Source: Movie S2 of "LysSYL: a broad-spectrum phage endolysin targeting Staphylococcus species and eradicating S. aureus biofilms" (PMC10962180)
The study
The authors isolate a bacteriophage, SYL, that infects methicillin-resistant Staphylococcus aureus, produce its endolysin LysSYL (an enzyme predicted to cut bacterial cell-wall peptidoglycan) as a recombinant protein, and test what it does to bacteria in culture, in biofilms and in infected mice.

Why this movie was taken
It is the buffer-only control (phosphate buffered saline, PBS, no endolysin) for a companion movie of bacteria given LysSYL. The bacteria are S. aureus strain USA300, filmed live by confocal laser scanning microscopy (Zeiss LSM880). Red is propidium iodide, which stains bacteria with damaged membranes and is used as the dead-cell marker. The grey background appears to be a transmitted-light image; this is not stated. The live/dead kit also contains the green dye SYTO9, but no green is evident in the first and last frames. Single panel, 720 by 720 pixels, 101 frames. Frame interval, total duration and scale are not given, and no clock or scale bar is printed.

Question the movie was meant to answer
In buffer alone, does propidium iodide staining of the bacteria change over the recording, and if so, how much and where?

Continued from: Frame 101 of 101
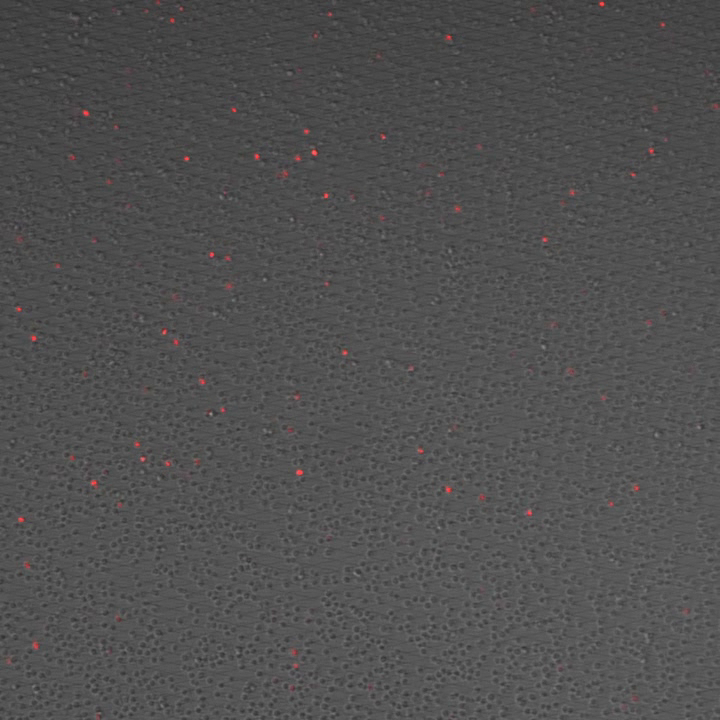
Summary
Each S. aureus coccus keeps propidium out with a thin membrane, held against turgor by a thick peptidoglycan wall. Propidium reports when that membrane opens and the dye reaches nucleic acid. In PBS, no added enzyme attacks the wall, though the cocci keep their own autolysins and have no carbon source.

At frame 1 about forty scattered cells were already stained among roughly 4,600, likely damaged before filming. A focus change at frame 4 revealed some others. From then on about fifty cocci turned positive one at a time, most within one or two frames, a few gradually. The pace was fairly even: 20 clear onsets in frames 5–50 and 29 in 51–101, with runs at 57–63 and 89–92 no denser than chance allows. About ninety spots were stained at the end. Nearly all cells still excluded dye, the density of the layer did not fall, and no lytic front formed. Onset sites usually held a cell-like body several frames beforehand, so most onsets were probably membrane failures in place rather than dead cells settling.

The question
Yes, propidium staining changes, but modestly: stained spots roughly double, from about forty to about ninety, or from about 1% to 2% of the layer. New positives are single and scattered; 9 of 22 fell in the left half up to frame 50, and 23 of 29 afterwards.

The movie answers this well for scale. In the companion movie with LysSYL, staining starts from a similar forty or so cells near frame 6 but exceeds 1,600 by about frame 61, so the background failure here is far too small to explain the enzyme's effect, if the two frame intervals match, which is not stated. Exact onset numbers remain uncertain because focus shifts and older signals fade. Without time units no death rate follows, and the cause is untested. Dye exclusion is also not proof of life: visible light can inactivate a related staphylococcus with little propidium uptake [PMC8005082].

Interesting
First, some cocci stain weakly before becoming bright in place, over two to five frames (32–34, 49–53, 91–92) or, in one lower-left cell, some fifteen (3–18). The membrane may leak before opening fully, or one partner of a dividing pair may fail. I am fairly confident of the gradual rise, less of its cause. Fast, focus-locked imaging with a membrane-potential dye and a septum stain could separate these.

Second, stained cells fade: on average a new positive loses about a third of its brightness within 30 frames, and 27 of 33 cells stained near frame 45 were dimmer near frame 97 at similar focus. Bleaching is the simplest cause, but early-stained cells in the LysSYL movie did not fade over its first 57 frames, so loss or degradation of nucleic acid is worth testing. Confidence in the fading is moderate, in its cause low; fixed stained cells under the same illumination would decide.

Third, what picks out the few that fail? Onsets were not significantly closer to stained cells than chance predicts, so released factors need not be invoked. In S. aureus, the autolysin Atl is thought to lyse a subpopulation of cells [PMC3409170], so uneven autolysis is a candidate beside light, dye and starvation. Confidence is low; an atl mutant and varied light dose, in replicate fields, would test it.

